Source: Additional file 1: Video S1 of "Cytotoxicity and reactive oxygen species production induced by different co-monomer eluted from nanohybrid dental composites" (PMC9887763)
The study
The authors compare three commercial nanohybrid dental filling composites, looking at their filler particles, how fully they cure, what leaches out of them, and how the leached material affects cultured human gingival fibroblasts (HGF-1 line).

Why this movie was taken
It is the live recording of the reactive oxygen species (ROS) test. Cells were given medium in which light-cured composite discs had soaked for 24 h, together with 5 µM CellROX Green, a dye that fluoresces green when oxidised by ROS and bound to DNA; its signal is expected mainly in nuclei and mitochondria. Four columns: NC (negative control), TN (Tetric N-Ceram), CX (Ceram X Sphere Tec One), DN (DenFil NX). Top row, labelled GFP: the green dye channel (no GFP is expressed). Bottom row, Merge: green over what appears to be a transmitted-light view of the same field. The assay was run at 37 °C for 16 h on a plate reader; the movie's frame interval and the scale bar length are not stated.

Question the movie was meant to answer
Does the green ROS signal in the cells change over time, and does it differ between the control and the three composite eluates?

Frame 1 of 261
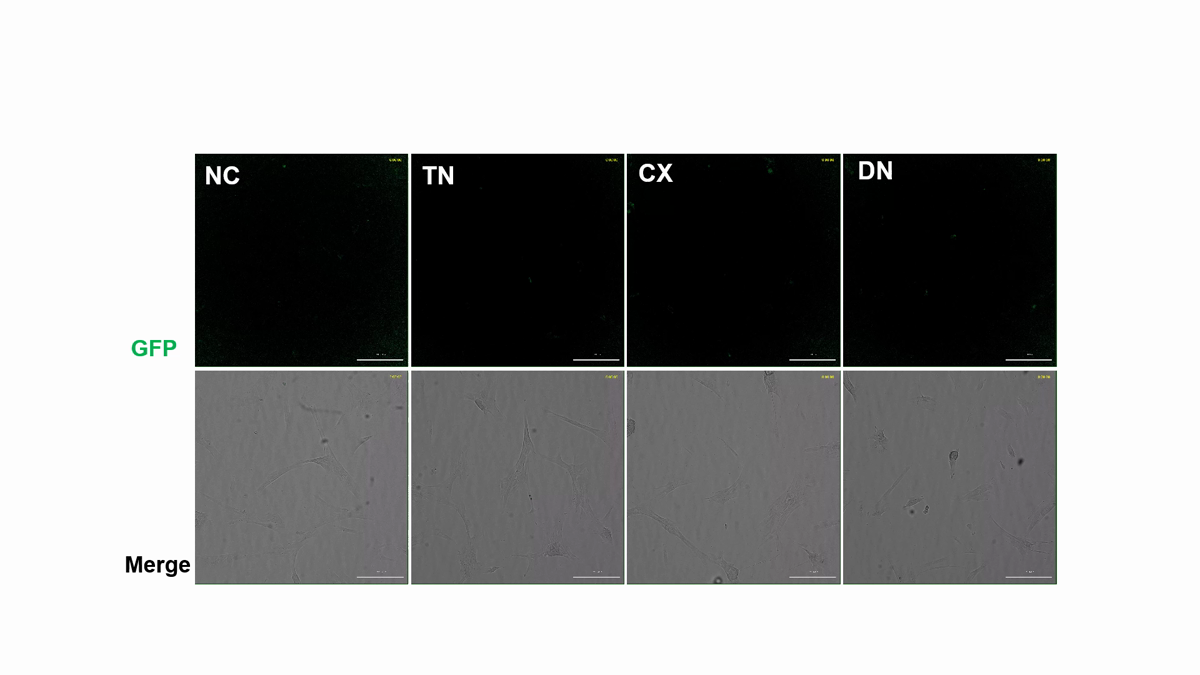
These are human gingival fibroblasts, the connective-tissue cells that build and maintain the collagen matrix of the gum. Their mitochondria and oxidases continually make ROS, which glutathione and antioxidant enzymes normally keep low. Light-curing leaves some methacrylate monomer unreacted. In other studies, leached monomers such as TEGDMA or HEMA bind and deplete glutathione, letting ROS build up; which ones are present here isn't given. CellROX reports that balance: once oxidised it binds DNA and fluoresces, so its signal reflects oxidation accumulated over time more than ROS at one instant. The experiment asks whether any eluate tips cells beyond the control.

At the start, oxidised dye is near background in all four conditions, so little has accumulated, or the dye has not yet fully loaded. Most cells are sparse, attached and spread, with the thin, elongated or branched form of adherent fibroblasts, so there is no widespread loss of adhesion. The few faint points in DN include one over a compact, tailed cell and one over a small clump; in CX, one lies over a compact cell body at the field's edge. These cells may be poorly spread or already stressed, but thickness or autofluorescence could also explain the signal. With so few cells per field, they don't establish a difference between materials.

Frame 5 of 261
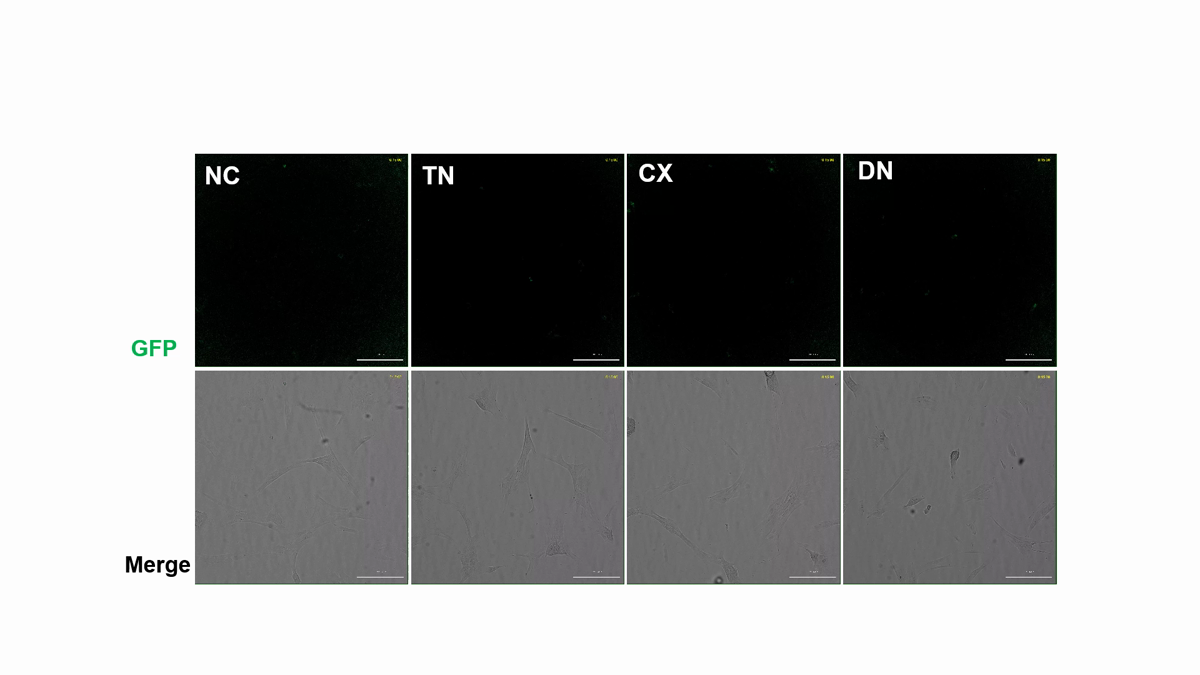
The fibroblasts have not measurably shifted their redox balance in this short interval. Oxidised CellROX stays near background in the control and all three eluates, so no condition shows a rapid oxidative burst. Antioxidant defences may be coping with whatever has leached, but incomplete dye loading or too little time for the signal to accumulate would look the same.

The cells remain anchored and spread. In TN and CX, their long processes keep almost the same course while a few cell bodies and edges change outline slightly, probably as actin-driven protrusions extend and retract around stable adhesions. That modest remodelling suggests these cells are still active, with no sign of acute rounding or detachment.

The faint persistent point in TN lies over a pair of small dark granules beside a thin process, not over a recognisable nucleus. It is more likely autofluorescent or dye-binding debris than a ROS response.

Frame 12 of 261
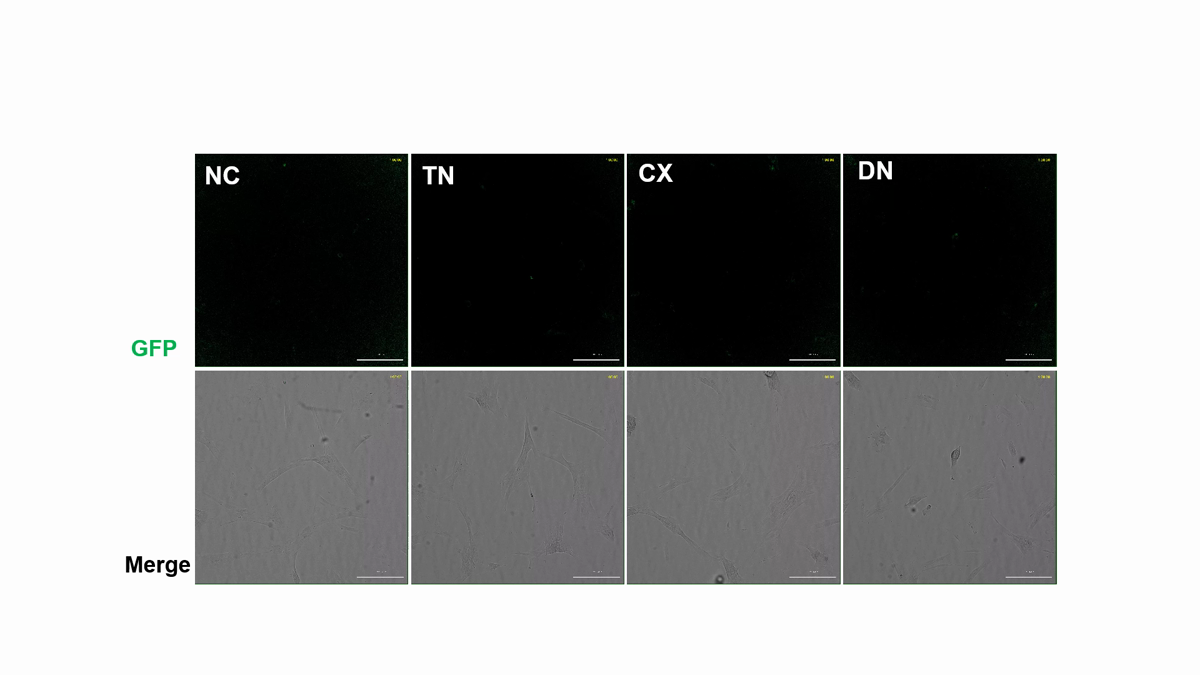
The fibroblasts are settling flatter onto the substrate while their redox state largely holds. In DN, the small dense clump loosens and pales, and in TN two dense cell bodies spread into broader, paler ones; the body of the control's arching cell fades a little too. Debris in the same fields stays as dark and sharp as before, so this is probably real thinning rather than a focus change, with actin-driven protrusions and new adhesions drawing the cells flat. Recovery from plating or a medium change could prompt it. Because the control shares it, it says nothing about the eluates.

The clearest activity is in DN, where the compact, tailed cell gradually draws out a short point opposite its tail and becomes more spindle-shaped, as in a fibroblast starting to spread or polarise. Its oxidised CellROX begins to climb as it does so, by roughly half in 45 minutes, though it is still weak. Most other cells in all four fields stay near background, and slow dye loading could hide small rises there. The cell's active reshaping argues against its dying, but stress remains possible, and its thickness may explain part of the glow.

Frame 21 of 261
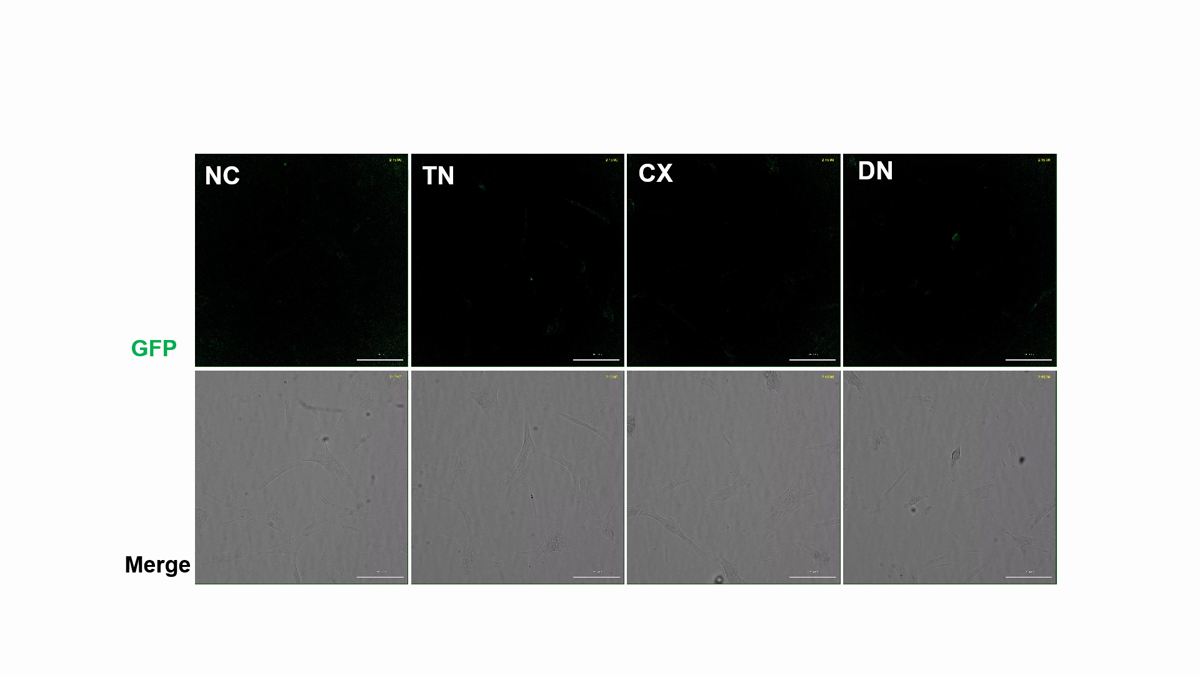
The fibroblasts are beginning to build up oxidised CellROX across several cells, the first rise not confined to one. In DN, the compact, tailed cell more than doubles its signal over the interval, and a slender cell at the field's edge becomes faintly visible. In TN, several elongated cells now emerge along their length, and CX shows only a trace along a long process. Control cells remain close to background.

The signal follows cell bodies and processes rather than marking only nuclei, so it probably comes partly from mitochondria, where respiration supplies ROS close to mitochondrial DNA. Its slow onset fits cumulative dye loading and oxidation, including by normal metabolism, better than a sudden burst. TN and DN may be moving ahead of the control, but cell thickness, focus and the few cells per field leave this uncertain.

The DN cell's continued climb keeps stress possible, although it stays attached and spindle-shaped. Dense bodies in TN and DN go on flattening, and no widespread rounding or detachment accompanies the rise.

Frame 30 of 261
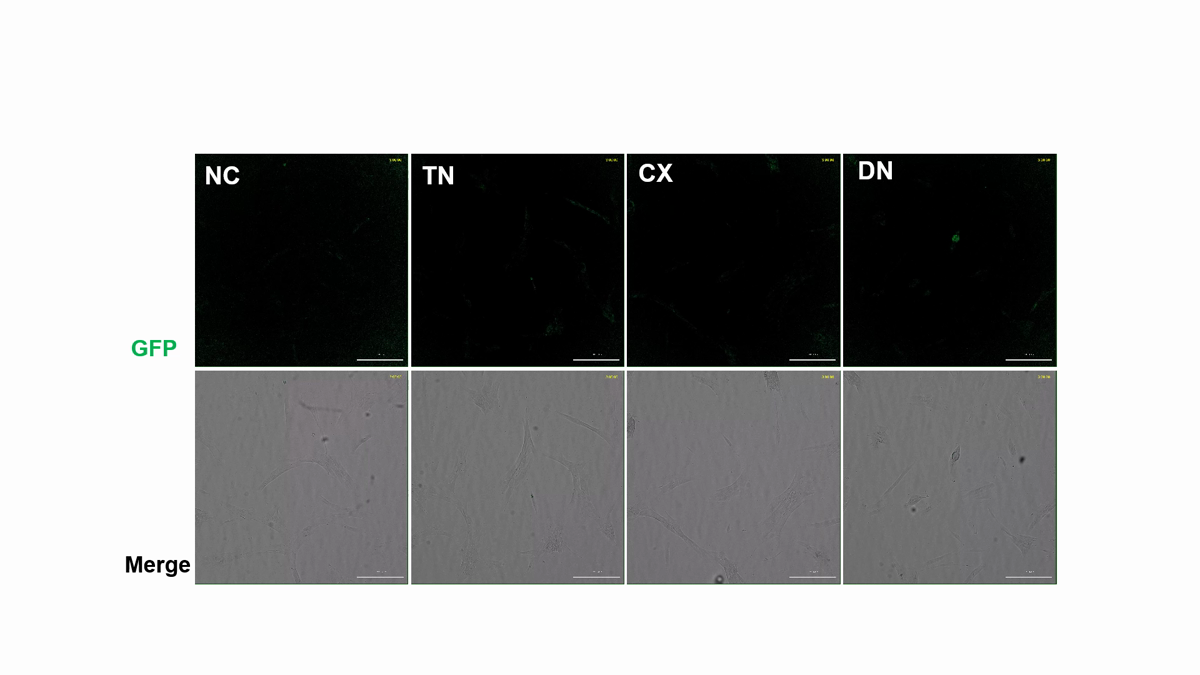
The fibroblasts keep accumulating oxidised CellROX gradually, and the rise now reaches every condition. Faint elongated cells begin to emerge in the control too, while TN's slender cells stand out more clearly and, in CX, the long process and a cell at the field's edge become easier to see. A rise shared with untreated cells points to dye loading and ordinary respiration as its main source, so the possible TN and DN lead I raised earlier cannot yet be credited to leached monomer.

The compact DN cell remains the exception: its signal climbs steadily and fills a rounded patch in the cell body, leaving the tail much dimmer. Oxidised dye is probably binding nuclear DNA or mitochondria clustered around the nucleus, though the thickest part of the cell would also look brightest. It may be more oxidised than its flat neighbours, which stay faint, but it keeps its spindle shape and attachment. Cells elsewhere hold their positions and processes, so the rise brings no visible loss of adhesion.

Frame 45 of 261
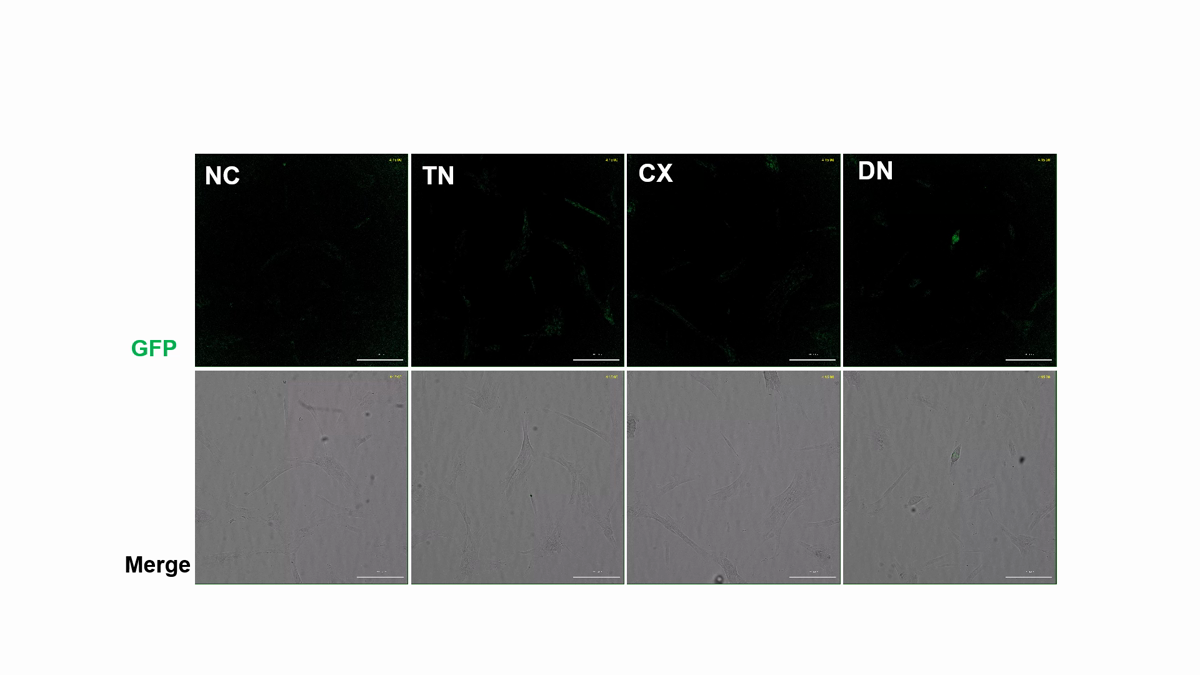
The fibroblasts keep accumulating oxidised CellROX at a slow, steady pace, and the gap between conditions is becoming easier to see. TN's elongated cells now stand out along much of their length, with a grainy signal that would fit dye bound to mitochondrial DNA, though camera noise and compression could add to the graininess. CX cells gain more modestly, and the control's broad, arching cell remains barely above background. This strengthens the possible TN lead that I had set aside, but uneven dye loading or focus between wells could still produce it.

In DN, the compact cell brightens further and its signal now stretches along a fuller, double-pointed spindle, so oxidised dye is no longer confined to one rounded patch. The cell is still reshaping while attached, which argues against it dying. Small patches also emerge over flatter neighbours, probably around their nuclei, so this cell looks less like a lone exception and more like the brightest of a general rise. No cells visibly round up or detach.

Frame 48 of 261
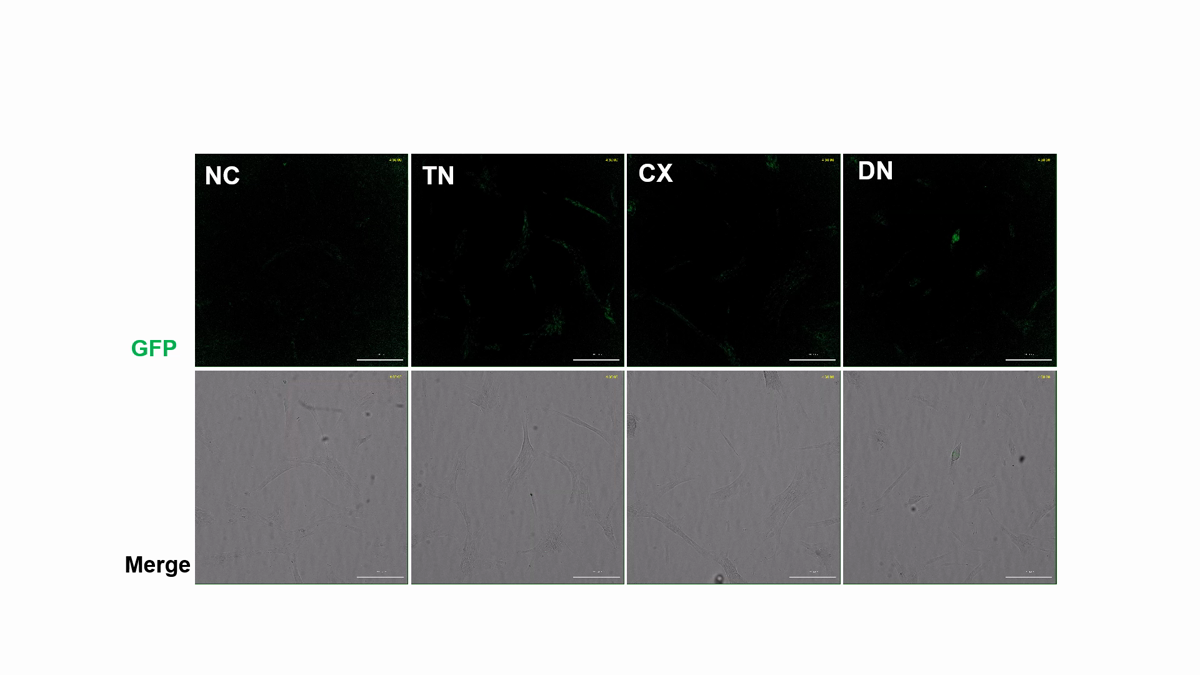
The fibroblasts' redox state moves only slightly over this short interval, about 15 minutes by the movie's clock, which fits slow accumulation of oxidised CellROX rather than a burst. In TN, the elongated cells and the broad, granular cell gain nearly a fifth. Their speckles stay roughly in the same parts of each cell, which makes pure camera noise less likely and fits dye held on mitochondrial DNA, though this resolution cannot show single mitochondria. The control's arching cell stays barely above background, and the haze at that field's edges follows no cell, so it is not a ROS signal. TN's possible lead over the control therefore holds and widens a little.

In DN, the compact cell stays brightest and keeps both pointed ends, while its signal fills slightly more of the cell. Its double-pointed shape is holding, as in a fibroblast that has settled into a bipolar form. Its flatter neighbours are as bright as TN's cells or brighter, so early oxidation is not peculiar to TN. Cells elsewhere remain attached and spread.

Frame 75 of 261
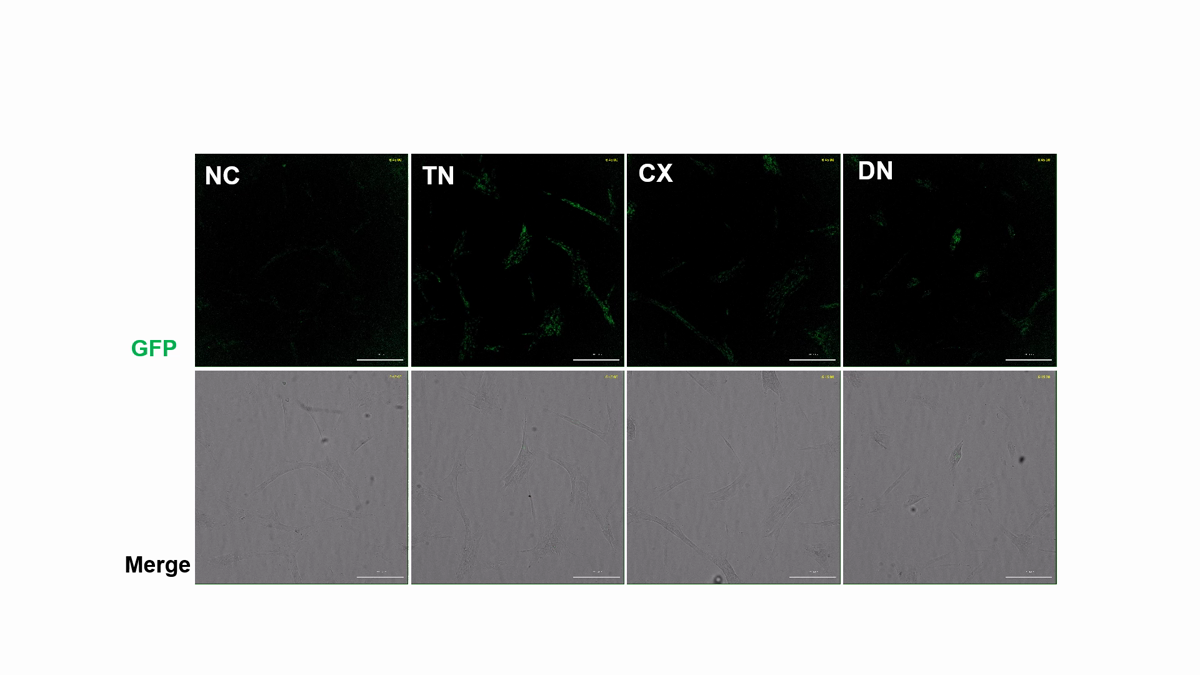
TN fibroblasts are now accumulating oxidised CellROX clearly faster than the control, so the lead I left unresolved has widened, and they overtake DN's. TN's cell signal more than doubles in a little over two hours, while the control's rises by less than half. The rise is gradual and shared by slender and broad cells alike, which argues against cell thickness or one damaged cell as its cause. Its grains run through bodies and processes without filling a distinct nucleus, which fits mitochondrial oxidation. Leached monomer draining glutathione could explain this, but uneven dye loading or focus between wells remains possible.

CX cells follow, roughly doubling from a lower level, with speckles now tracing the long process and a broad cell. The control's arching cell gains only slightly.

In DN, flatter neighbours keep gaining, so DN stands above the control even without its compact cell. That cell's bright core dims, but its signal covers more area and its total still edges up. It has probably flattened, spreading its dye thinner, so its early peak brightness owed much to thickness. Cells remain attached in every field, so TN's stronger signal brings no visible detachment.

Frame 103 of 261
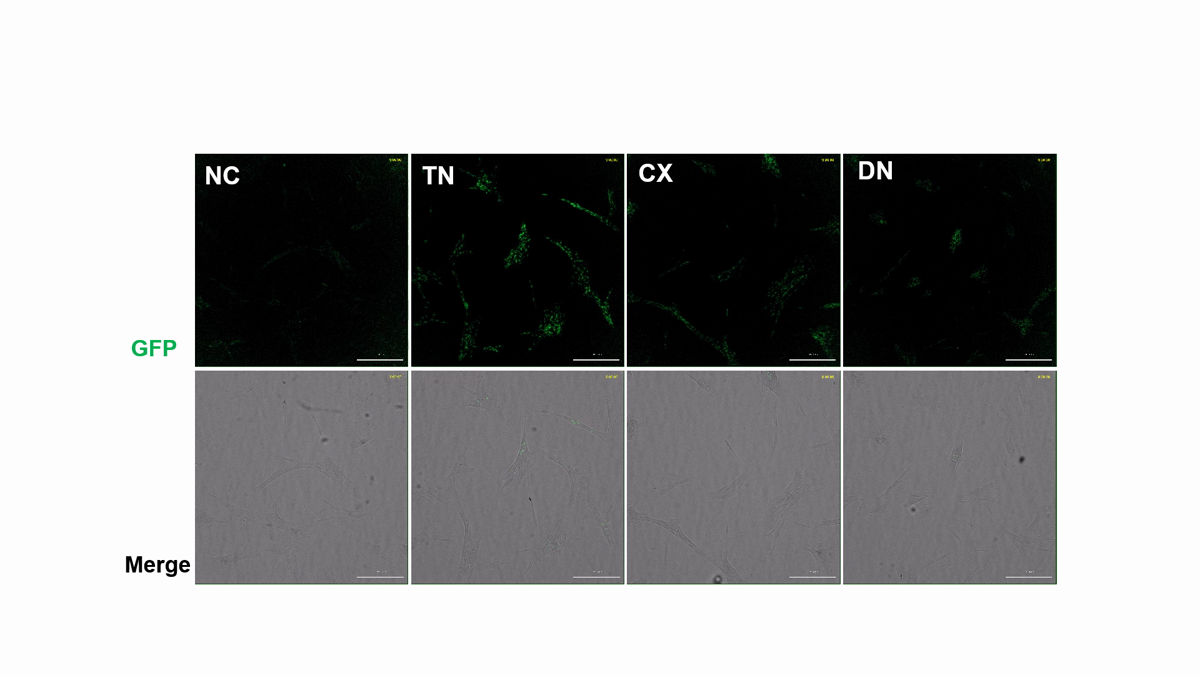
TN fibroblasts keep accumulating oxidised CellROX steadily, with no jump. The slender cells, the broad granular cell and the cells at the field's edge all brighten together, enough that the signal begins to show in several of them in the merge. The grains are crisper but still follow bodies and processes without filling nuclei, so mitochondria remain the likelier site.

CX and control cells rise by much the same fraction as TN's, a little over half, from lower levels. In CX the gain is mainly along the long process, in the speckled broad cell and in a cell at the upper edge; in the control the arching cell strengthens faintly. TN's absolute lead over the control therefore widens while its proportional lead, nearly threefold, holds. A shared process such as dye loading and ordinary respiration may be lifting all three, with TN's cells oxidising dye faster throughout, though unequal loading between wells would look the same.

In DN, the compact cell's bright core becomes a wider, dimmer, grainy patch, much like its neighbours, supporting the idea that it has flattened and that thickness exaggerated its early peak. The neighbours gain more slowly than TN's cells but remain well above the control, so DN's early lead did not rest on this cell alone. Cells in all four fields stay attached and largely in place.

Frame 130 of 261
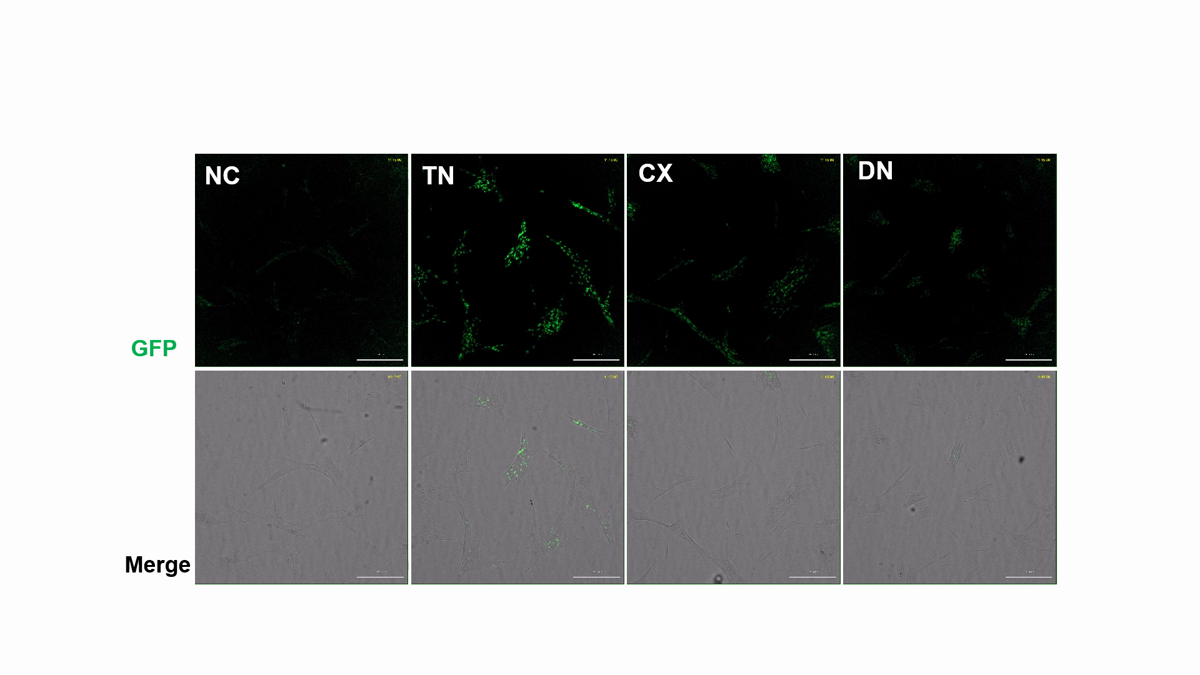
TN fibroblasts keep accumulating oxidised CellROX, and the signal is gathering into discrete bright spots. The fine grains along the slender and broad cells gradually give way to coarser puncta separated by dark gaps. In the merge, puncta strengthen first in the central cell and a slender neighbour, then in other cells, so the rise is shared but uneven. Mitochondria may be fragmenting, as human fibroblast mitochondria do after peroxide stress in other work (PMC10886641). Alternatively, cells may be collecting dye or damaged mitochondria in lysosomes; without an organelle marker, my mitochondrial reading is less secure. Sharper focus could exaggerate the spots.

CX cells show a weaker version, with clearer speckles along the long process and in the broad cell, and DN's flat cells also look more spotted. The coarsening is therefore not peculiar to TN. DN's compact cell gains slightly and shows faintly in the merge. The control's arching cell stays faint, but control cells again rise by about the same fraction as TN's. TN's absolute lead widens, with no visible rounding or detachment; unequal loading remains possible.

